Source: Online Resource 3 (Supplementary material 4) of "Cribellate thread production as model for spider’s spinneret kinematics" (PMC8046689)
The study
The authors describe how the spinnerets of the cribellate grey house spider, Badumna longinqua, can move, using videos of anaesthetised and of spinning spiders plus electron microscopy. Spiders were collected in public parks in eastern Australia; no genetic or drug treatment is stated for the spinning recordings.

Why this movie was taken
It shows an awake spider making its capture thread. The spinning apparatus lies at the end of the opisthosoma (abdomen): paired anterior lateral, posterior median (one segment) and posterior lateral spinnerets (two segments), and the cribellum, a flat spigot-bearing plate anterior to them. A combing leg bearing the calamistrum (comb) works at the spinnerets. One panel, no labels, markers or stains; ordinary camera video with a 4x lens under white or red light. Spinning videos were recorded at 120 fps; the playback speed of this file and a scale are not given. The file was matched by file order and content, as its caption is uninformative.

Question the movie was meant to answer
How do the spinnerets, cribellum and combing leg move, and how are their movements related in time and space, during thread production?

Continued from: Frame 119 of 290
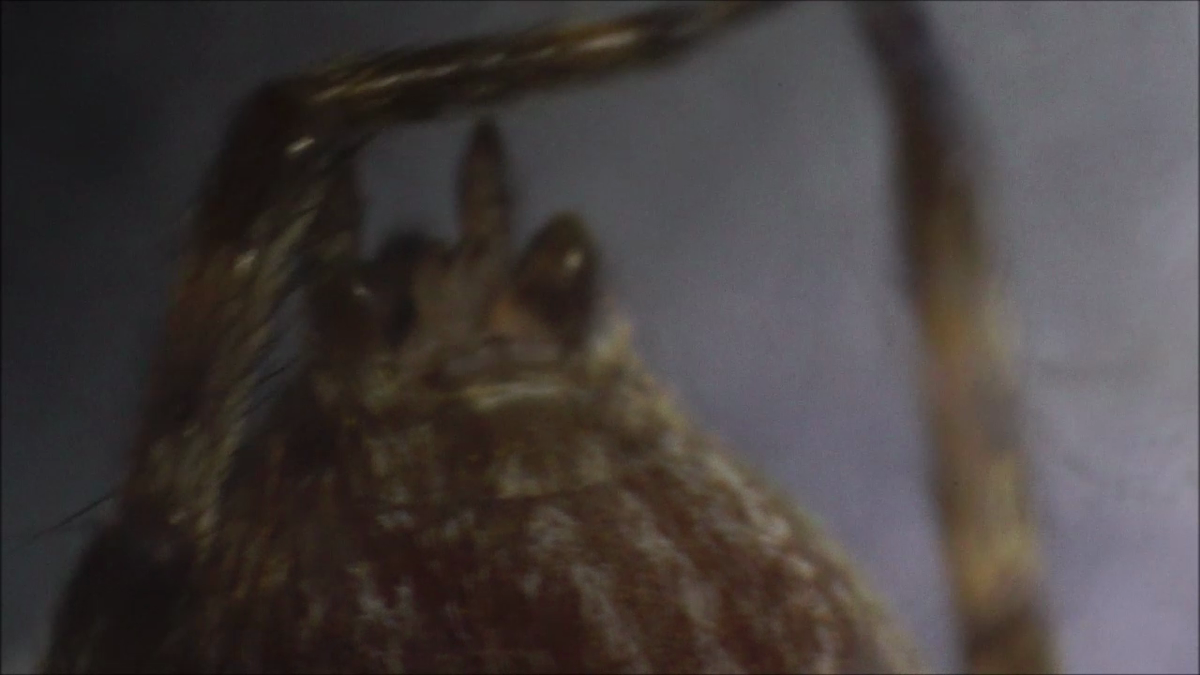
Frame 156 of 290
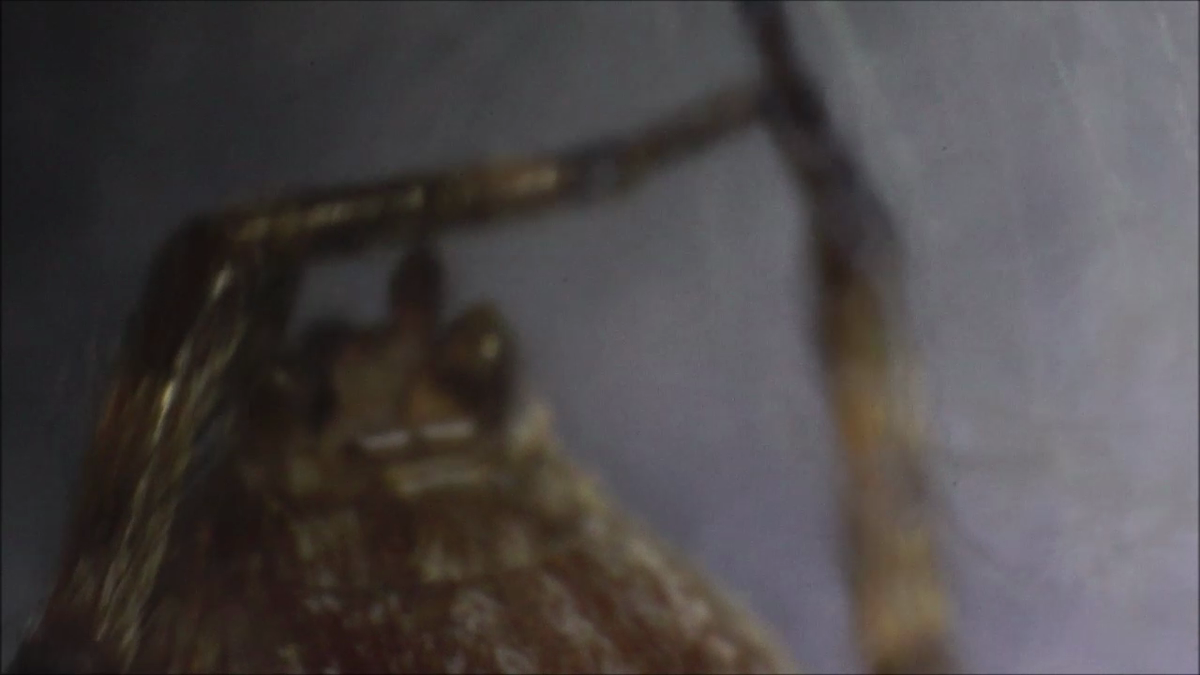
The spider completes a seventh combing cycle and is partway through the eighth working stroke. Both cycles begin with the comb at the cribellum and both slender spinnerets upright, about 21 frames apart, so the rhythm holds. The combing leg stays braced on the strut leg as the pair moves together, and the whole abdomen drifts forward and toward the combing leg's side without disturbing the sequence, which suggests the stroke is set relative to the body.

In the eighth stroke both slender spinnerets are already shortened while their tips still project behind the advancing leg. That again argues against a push on the tips and favours active folding, although pressure on their shafts remains possible. One then rises close against the comb, not yet at full length.

Late in the seventh stroke, this spinneret is fully erect while the cribellar bars are still bright and the pale median lobes still raised; both change only afterwards, before the reset. Plate, median lobes and slender spinneret are therefore probably controlled separately within one rhythm. Nanofibres remain unresolved.

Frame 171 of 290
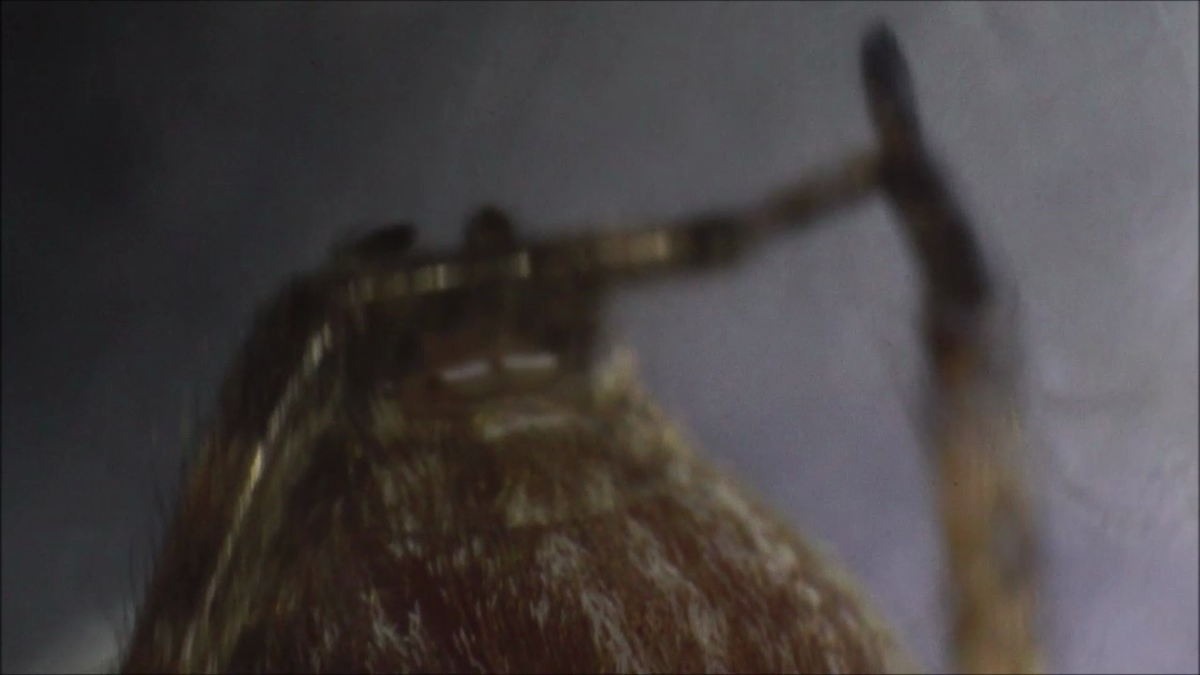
The spider finishes the eighth pull, resets, and begins the ninth working stroke, keeping the same order of events. As the comb slows at the end of the pull, the visible slender spinneret is already fully erect while the cribellar bars are still bright. The bars dull about two frames later, before the reset, and the plate broadens. This supports the idea that plate and spinneret are controlled separately, the plate tilting back only when pulling ends. The combing leg then whips forward past both upright spinnerets without visibly bending them.

In the new stroke the comb moves backward over the spinneret bases, outpacing a smaller backward shift of the abdomen. The slender spinnerets first stay up, then fold within about two frames. The one on the combing leg's side swings strongly toward the midline, its tip still clear behind the leg. This sideways swing favours active folding, probably bringing supporting silk toward the nanofibre mat, though pressure on its hidden base could contribute. The bars brighten with the fold; fibres remain unresolved.

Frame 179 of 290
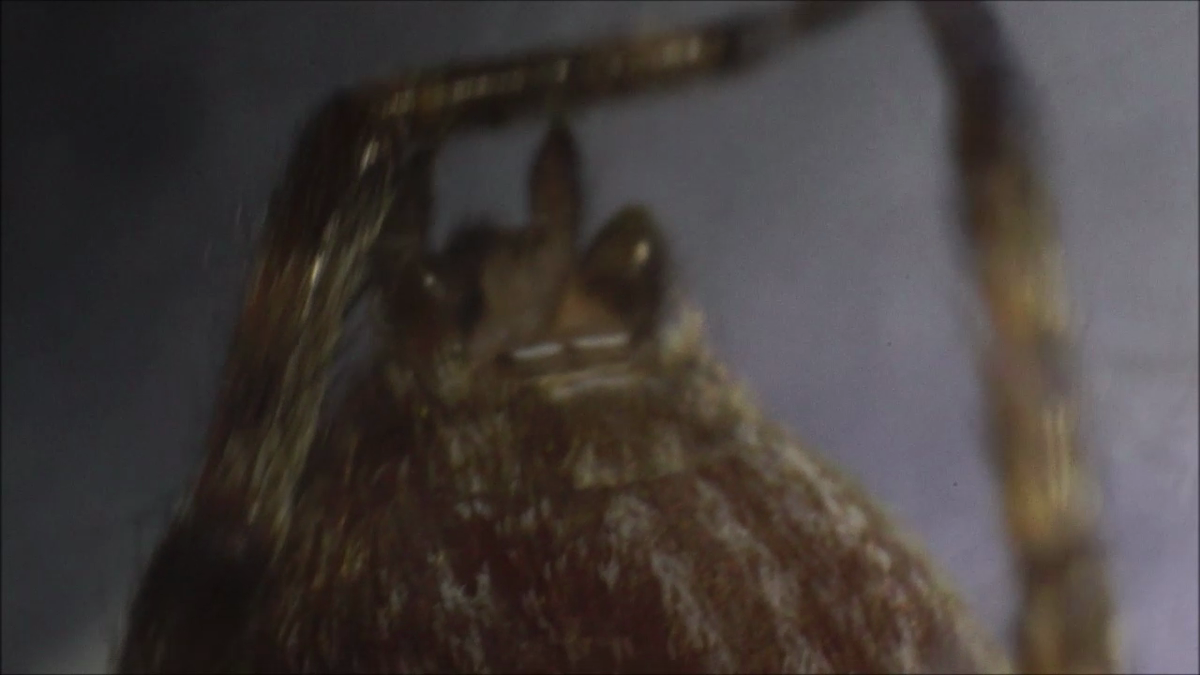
The spider draws the ninth working stroke past the spinneret tips, and the calamistrum leg moves backward much farther than the abdomen, which drifts slightly backward and away from the combing leg's side. The comb therefore truly separates from the cribellum, lengthening any attached nanofibres, though none are resolved. The strut leg moves back with it and their contact leaves view.

The slender spinneret on the strut leg's side re-erects right behind the comb, its tip emerging only as the leg clears it. Its partner also stands upright beside the combing leg, so both rise within the pull. This tracking still fits either release from contact or active guiding of the fibres.

The two dark stout spinnerets, probably the anterior laterals, hold almost still while the slender ones extend and the pale median lobes stand raised between them. That suggests the spinneret types move separately, with the probable posterior median and posterior lateral pairs doing most of the moving. The cribellar bars stay bright throughout while creeping toward the fold, as in earlier pulls.

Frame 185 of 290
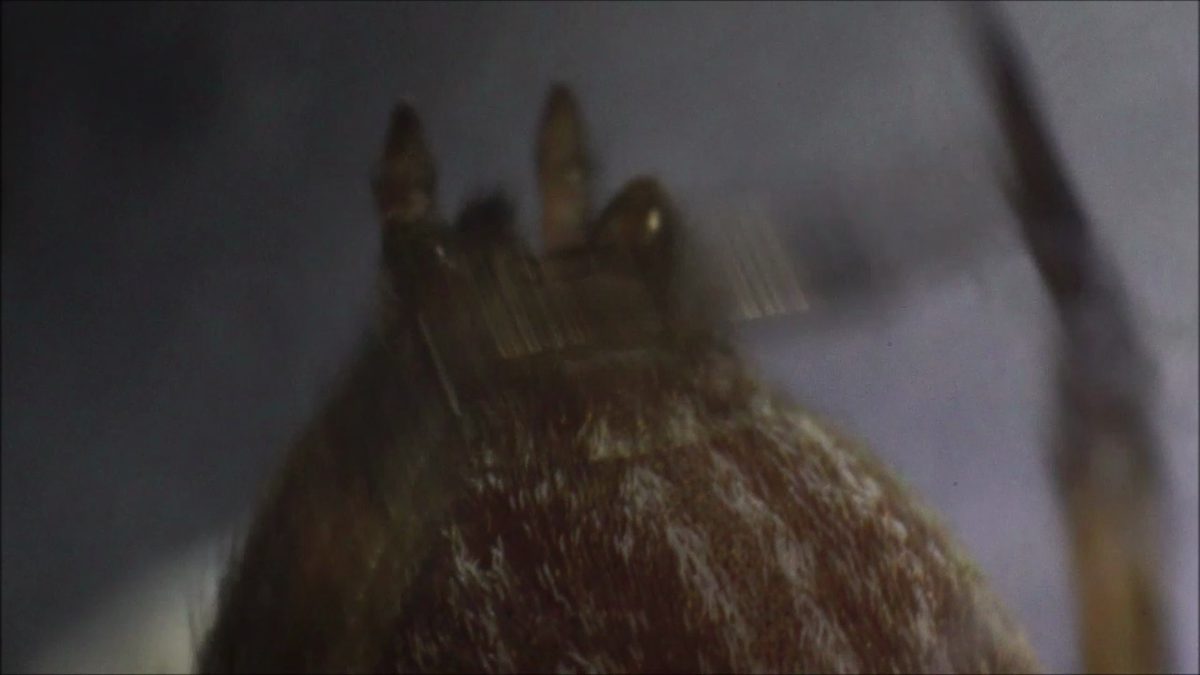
The spider ends the ninth pull and makes its fast reset, and it again tilts the cribellum before the comb returns. The bars are bright as the calamistrum leg slows, fade within about two frames and stay dull while the leg lingers behind the spinnerets. The plate itself broadens as they fade, and the pale fold just in front remains bright, so a local plate movement explains this better than a general lighting change. The pale median lobes start to sink about two frames after the fading begins. Plate and probable posterior median spinnerets thus reset just before the leg does, perhaps readying the plate for its next pass.

As the leg slows, the abdomen drifts backward at nearly its pace, so the comb gains little further distance from the cribellum.

The combing leg then whips back over the cribellar region within about two frames, and the strut leg swings forward with it. Both slender spinnerets stand upright as it passes, confirming that the partner had only been hidden. The parallel streaks are blurred leg glints, not resolved nanofibres.

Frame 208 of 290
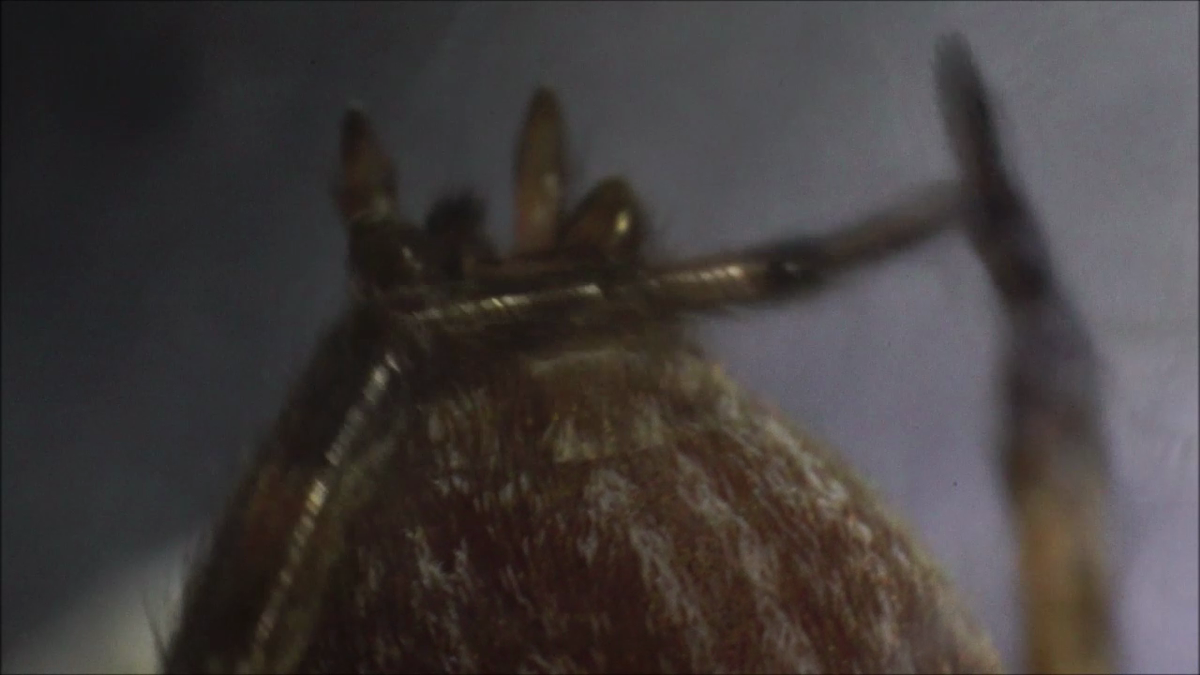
The spider completes a tenth combing cycle and is back at the start of the next, with the comb over the front of the spinning field and both slender spinnerets upright. The combing leg again draws past shortened spinnerets and slows behind them. The visible slender one rises close to the leg and is fully erect before the reset, so the rhythm and order hold.

The cribellar bars are bright through the pull and dull while the leg lingers. The pale lobed structure between the two dark anterior lateral spinnerets stands high while the bars are bright, then sinks over about three frames once they dull. By the time the comb lands, it is a low, dark-edged rim behind a cribellum that now shows two broad, rounded halves. The probable posterior median spinnerets may therefore rise to lay silk onto the mat during the pull and lower to let the comb reach the plate.

The abdomen also sways: away from the combing leg's side as the stroke begins, back toward it around the pull's end and reset. This could be recoil or active positioning. The strut leg's visible tip extends beyond the contact, with no support resolved there, so it acts as a moving brace. Nanofibres remain unresolved.

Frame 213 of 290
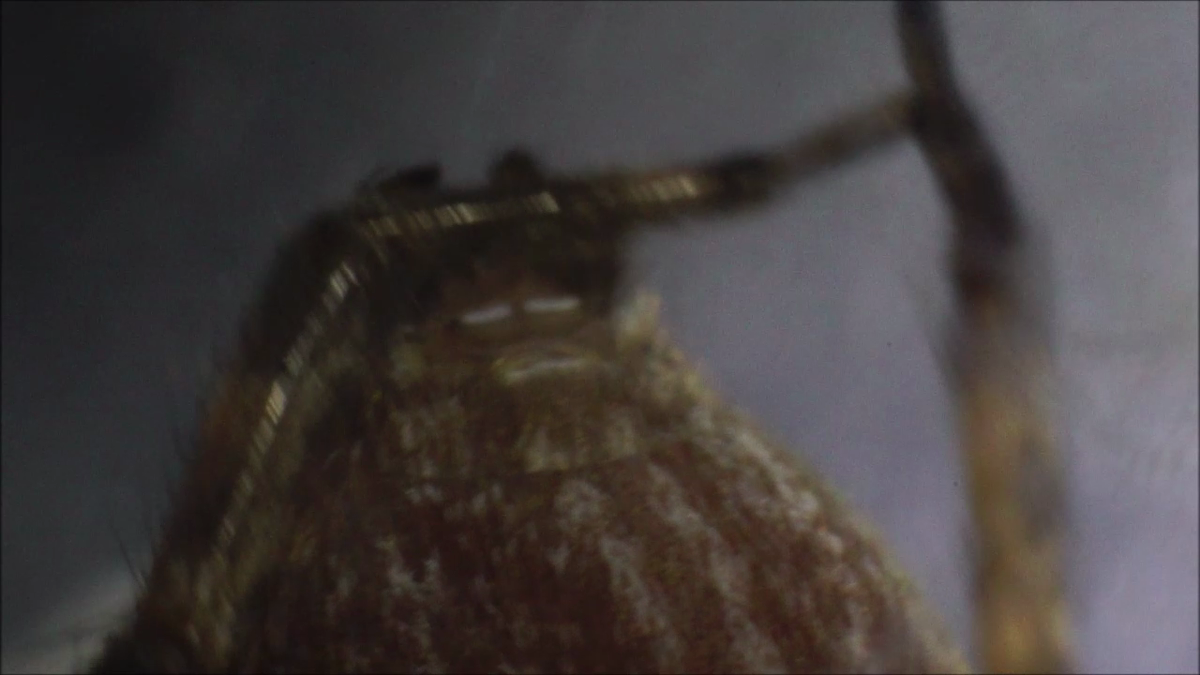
The spider begins its eleventh working stroke, and the usual coupling returns: the comb starts over the front of the spinning field, then moves backward across the spinneret bases. The strut leg travels with it at a fairly steady pace while the abdomen barely shifts along the body axis, so any nanofibres on the calamistrum would be lengthening. None are resolved.

Both slender spinnerets stay up at first, then fold. The one on the combing leg's side leans across toward the midline before shortening, while its tip is free behind the leg; its partner mainly shortens. A push on the tips cannot explain that lean, so active folding is favoured, probably to bring supporting silk toward the forming mat, although pressure on the hidden bases remains possible.

The cribellar bars emerge dull and brighten one frame later as the spinnerets shorten, again fitting a plate tilting into position. This time the abdomen drifts toward the combing leg's side early in the stroke, so the sway described last time is not fixed to one phase.

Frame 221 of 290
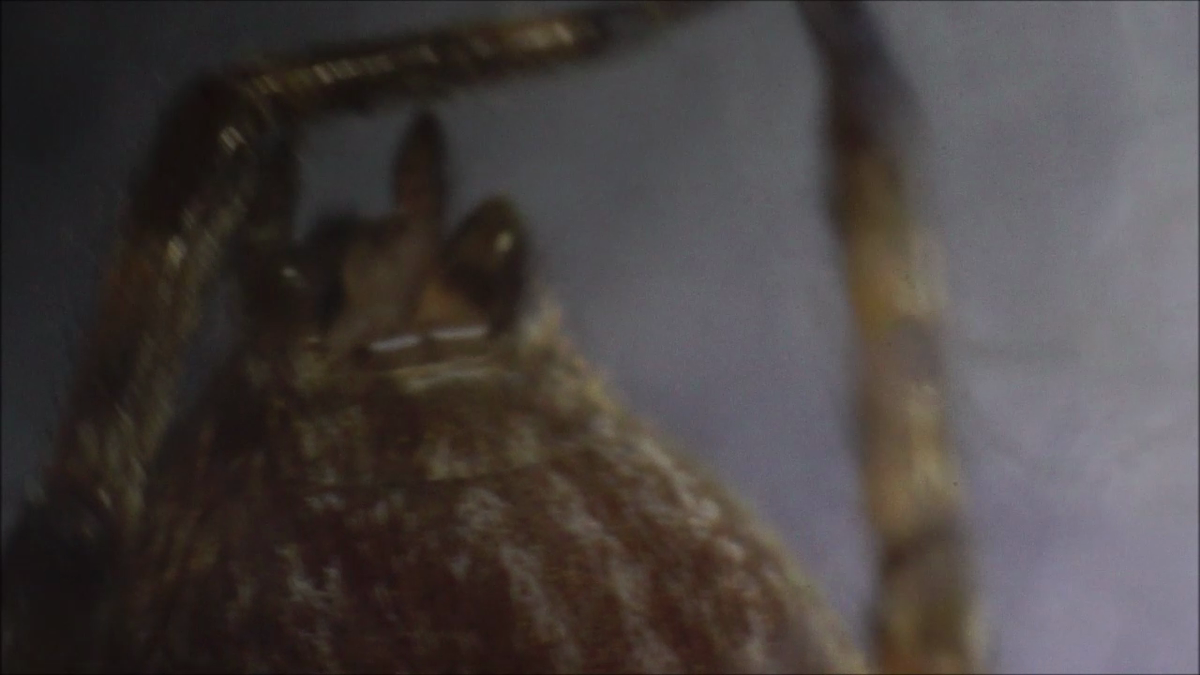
The spider carries the eleventh pull past the spinneret tips, widening the gap between calamistrum and cribellum severalfold as the leg moves backward and the abdomen shifts slightly forward. Attached nanofibres would be lengthening, though none are resolved. Abdomen and both legs also drift together toward the combing leg's side, so this looks like a whole-body shift that leaves the stroke intact.

The comb hides both slender spinnerets, then one rises close behind it to full length, and its partner stands beside the combing leg. Release from contact and active guiding of fibres both still fit. The dark stout spinnerets stay still on either side, while the pale lobes between them are already raised when uncovered and stay up, supporting the idea that the probable posterior medians help lay silk onto the mat during the pull.

The cribellar bars stay bright but move gradually closer to the fold in front, so the plate shifts or tilts progressively throughout the pull and not only when the bars dull. Abdominal rotation could foreshorten the gap, but the same creep has come with different body drifts in earlier cycles.

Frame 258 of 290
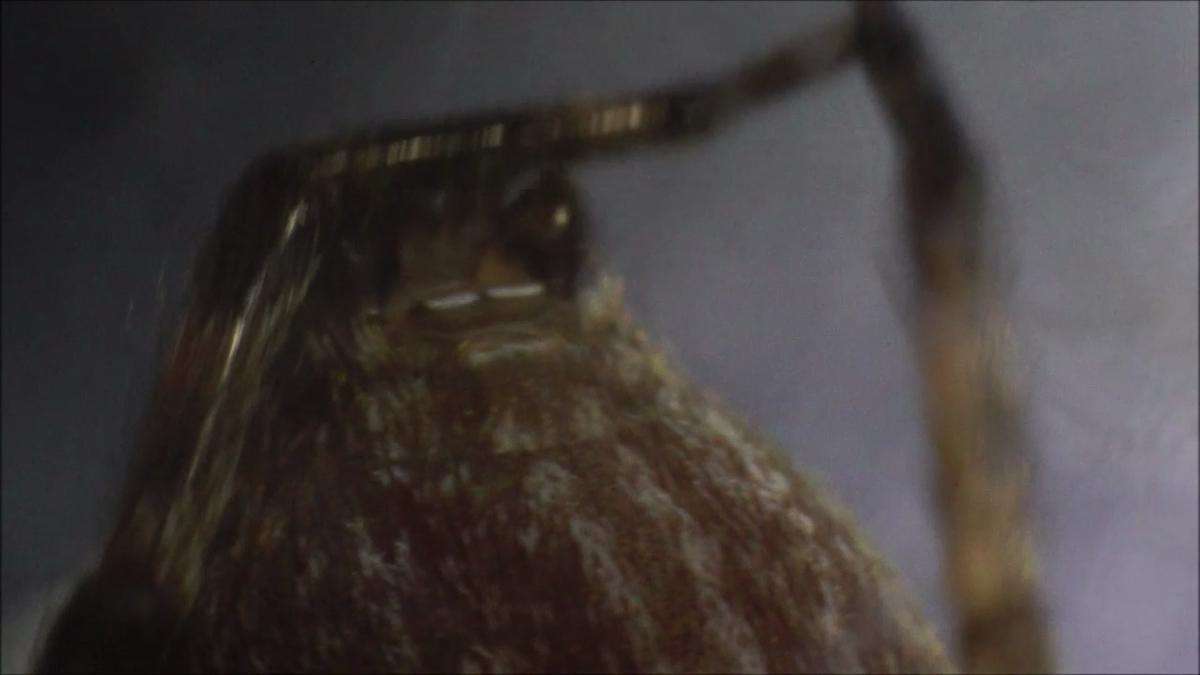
The spider finishes the eleventh cycle, completes a twelfth and is midway through the thirteenth pull, with matching poses still about 21 frames apart. Comb and strut leg still move together, and their contact recurs at about the same place on the strut. Meanwhile, legs and abdomen drift toward the combing leg's side, then back beyond their starting position, so the stroke remains set relative to the body.

Early in the twelfth pull, the slender spinneret on the combing leg's side again leans toward the midline while its tip is free, favouring active folding to bring silk to the mat. Its partner later rises behind the comb. Both are upright as the thirteenth begins; now neither tip projects behind the leg, though an upright one would, so they have folded.

The cribellar bars are bright mid-pull, dull while uncovered before the twelfth reset, when the plate broadens and the pale median lobes sink, and bright again now. This again fits a plate and probable posterior median spinnerets that change posture once per stroke. Nanofibres remain unresolved.

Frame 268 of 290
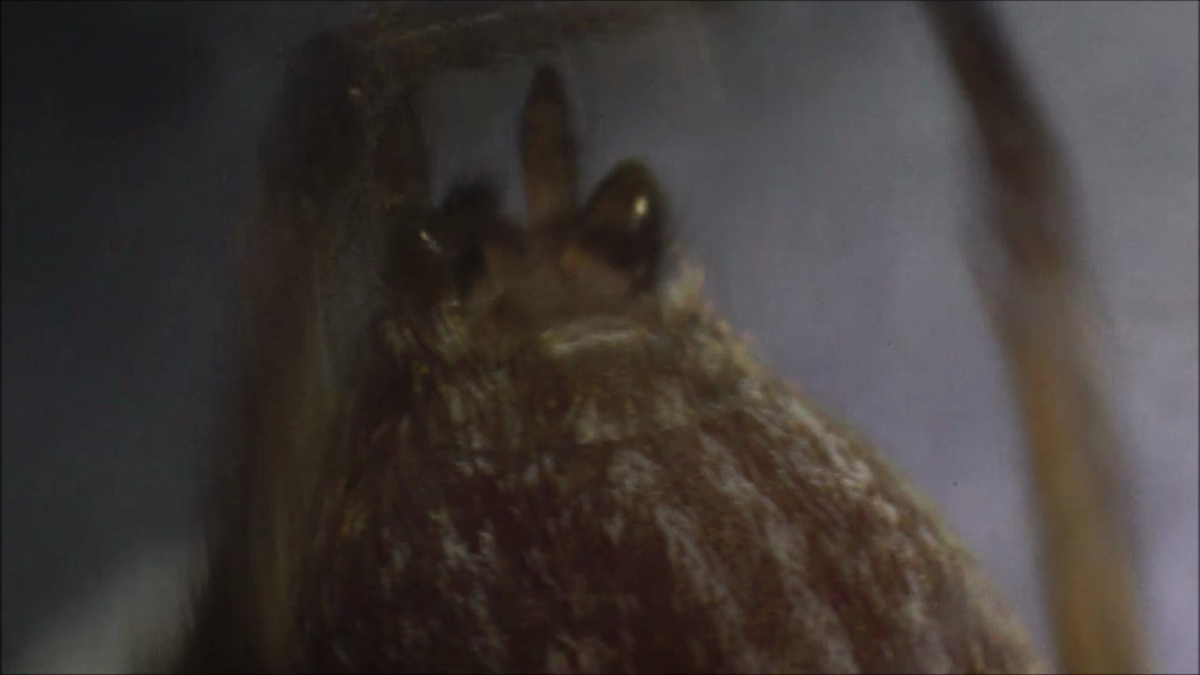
The spider finishes the thirteenth pull and begins its reset. The calamistrum leg slows behind the spinnerets, then blurs as the strut leg reverses and swings forward, again suggesting that the pair drives the return. During the pull, the abdomen barely shifts along the body axis, so attached nanofibres would be lengthening, though none are resolved. Abdomen and legs drift together away from the combing leg's side.

One slender spinneret emerges behind the comb with its tip at or under the leg, then stops at full length as the leg moves on. Its partner stands upright beside the combing leg. Release from contact and active guiding both still fit.

The cribellar bars remain bright after the spinneret is erect, then dull before the reset as the plate broadens. The pale lobes at the midline stay up until the bars have dulled, then sink, leaving the dark, hairy tip behind them, which does not move, standing clear. This repeats the tenth-cycle sequence, with plate and probable posterior median spinnerets resetting one just after the other once pulling ends.

